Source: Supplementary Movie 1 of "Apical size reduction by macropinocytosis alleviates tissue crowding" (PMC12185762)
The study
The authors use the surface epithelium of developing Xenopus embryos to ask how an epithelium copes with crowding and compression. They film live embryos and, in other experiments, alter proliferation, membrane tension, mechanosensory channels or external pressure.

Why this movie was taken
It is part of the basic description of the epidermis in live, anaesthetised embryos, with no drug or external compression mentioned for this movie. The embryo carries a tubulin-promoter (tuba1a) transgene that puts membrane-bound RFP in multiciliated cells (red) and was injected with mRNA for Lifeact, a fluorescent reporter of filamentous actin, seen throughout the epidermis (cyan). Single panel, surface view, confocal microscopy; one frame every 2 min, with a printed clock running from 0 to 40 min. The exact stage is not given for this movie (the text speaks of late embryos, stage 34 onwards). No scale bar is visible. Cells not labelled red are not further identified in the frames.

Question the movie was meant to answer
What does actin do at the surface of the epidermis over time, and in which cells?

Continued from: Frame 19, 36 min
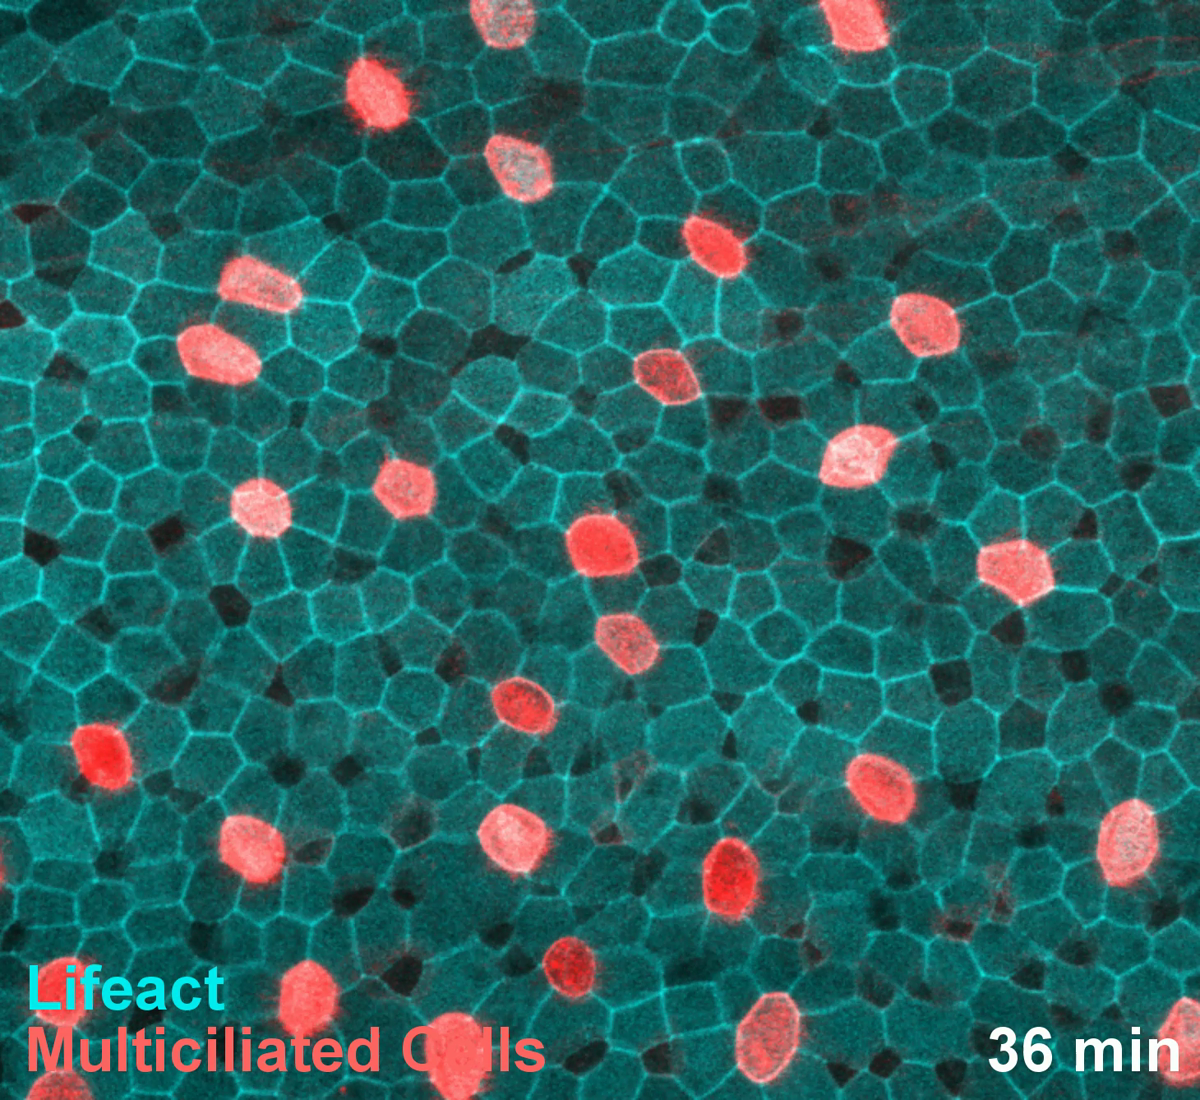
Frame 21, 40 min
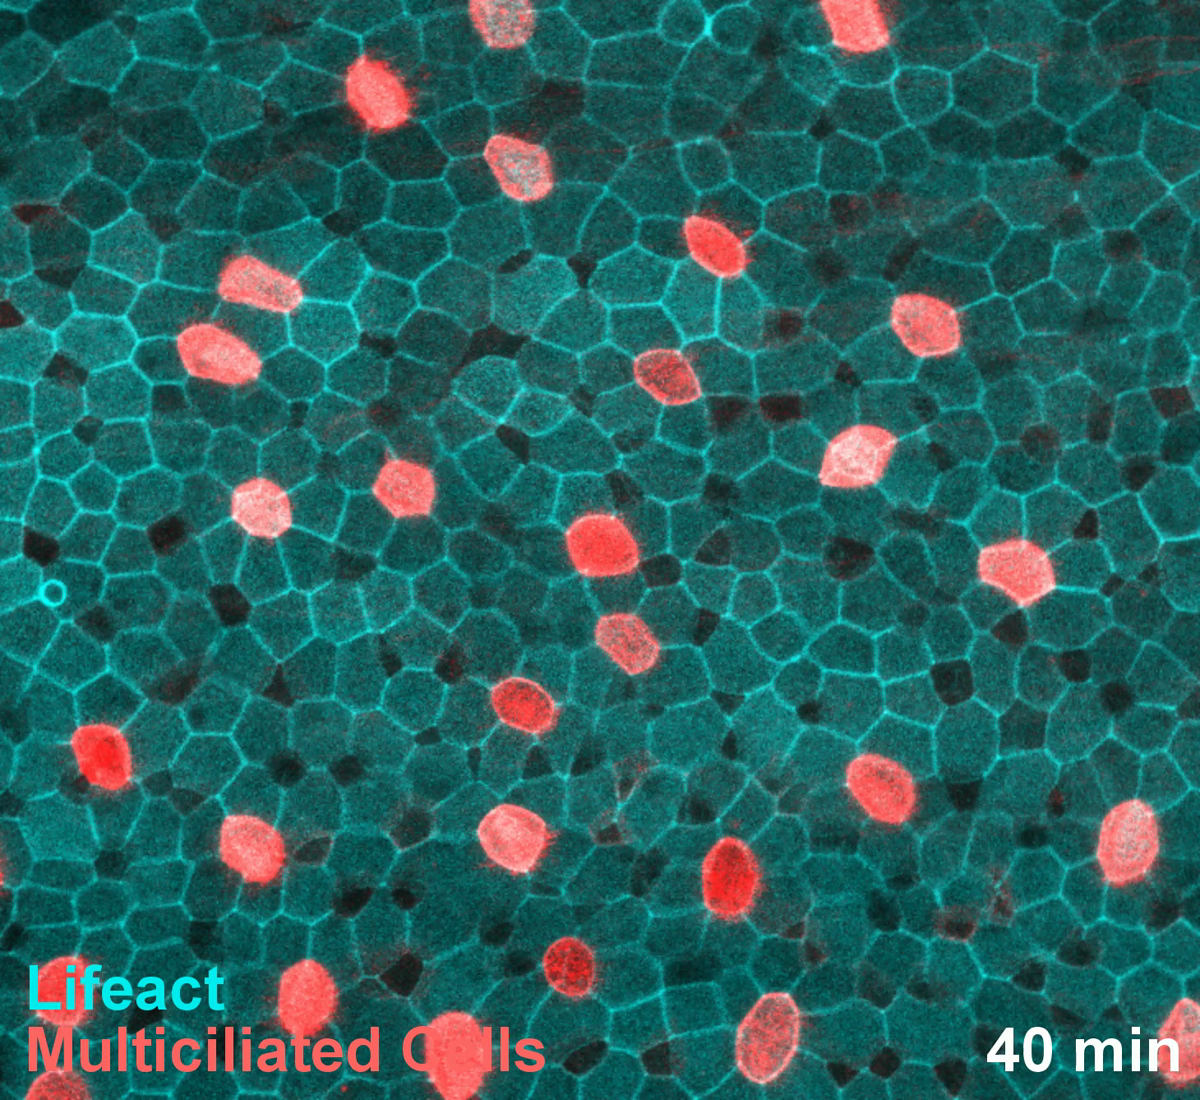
The pause ends: an unlabelled cell, probably a goblet cell, forms a new actin cup at a site away from any multiciliated cell. Lifeact shows no ring there at 36 min, a thin open ring pressed against a junction at 38, and a smaller, brighter one at 40, repeating the earlier opening and tightening. The quiet spell was therefore a gap in initiation, not lasting exhaustion. Closure lies beyond the end of the movie.

The second dividing cell closes its waist: the two furrow tips draw together at 38 min and merge by 40 into a dense actin band between two round daughters. The same kind of band followed the earlier division.

Over 40 minutes, multiciliated cells kept a stable apical mesh, while unlabelled cells repeatedly built transient rings, often at junctions, and two of them divided. Macropinocytosis remains the best reading: in another embryo of the same study, filmed in fluorescent dextran, dextran spots appear where similar rings have just closed. By removing apical membrane, cups could help a sheet that keeps adding cells adjust its surface area, but this movie shows neither uptake nor a response to crowding.

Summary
The epidermis stays a sealed, tension-bearing sheet while some of its cells remodel their surface locally. Multiciliated cells, marked by tuba1a-RFP, keep their positions and apical Lifeact for all 40 min, consistent with a stable mesh anchoring basal bodies. Unlabelled cells, probably mostly goblet cells, repeatedly build small transient actin rings. Actin thickens, often at a junction, opens into a ring, tightens to a bright spot and disperses. Most rings become a spot within 2-4 min and are nearly gone 6-8 min after opening.

About thirteen rings form, five of them beside multiciliated cells. They come unevenly: six open at 8-12 min and four at 22, but none between 24 and 36, before another at 38. Two unlabelled cells also divide, one furrowing at 16-20 min and the other at 34-38, each leaving a dense actin contact between round daughters. No gap appears. The rings resemble macropinocytosis, which would internalise apical membrane and fluid, perhaps trimming surface area in a sheet that is adding cells. Neither uptake nor a response to crowding is shown here.

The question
This movie answers it partly. Surface actin does three things: it maintains junctional belts and multiciliated apical meshes, it forms brief rings that contract and vanish, and it drives cleavage furrows in two dividing cells. The rings lie outside the RFP membrane, so they probably belong to unlabelled cells; goblet identity is inferred from size and abundance. Frames at 6-12 min show assembly and closure beside multiciliated cells, 18-24 a second burst, 24-30 its collapse, 30-36 a pause with a division, and 36-40 a fresh start. Macropinocytosis fits best. In two other embryos of the study, dextran spots appear where similar rings have just closed, and a myosin II reporter surrounds a ring. Here no membrane or fluid marker confirms uptake and no goblet marker identifies the cells.

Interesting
1. Cups often start at junctions, and five of thirteen adjoin multiciliated cells. These borders may offer extra actin, membrane or altered tension. Junctional starts are clear in most cases, but one ring opens within an apex. A preference for multiciliated neighbours is uncertain: their borders make up roughly a fifth of the visible border length, so five of thirteen could be chance. Test by mapping many events against randomised positions, and in embryos lacking multiciliated cells.

2. Initiation is uneven: rings open in two clusters, then stop for over ten minutes. Cells might share a tension or signalling state. Four openings in one 2-min step would be unusual, though not impossible, if thirteen starts were spread evenly, so confidence is moderate at best. Test with hours of filming alongside tension and Rho activity reporters, and ask whether bursts follow divisions, which add cells to the sheet.

3. Actin closes slowly, over about 12 min, around one end of a narrow Lifeact-poor cell, and its apex shortens there while the rest stays exposed. The ring might belong to that small cell, trimming its own apex, or to its neighbours closing over it. The surface view cannot decide, and low reporter could hide other events. Test with ionocyte and small secretory cell markers, a uniform membrane label and depth imaging.

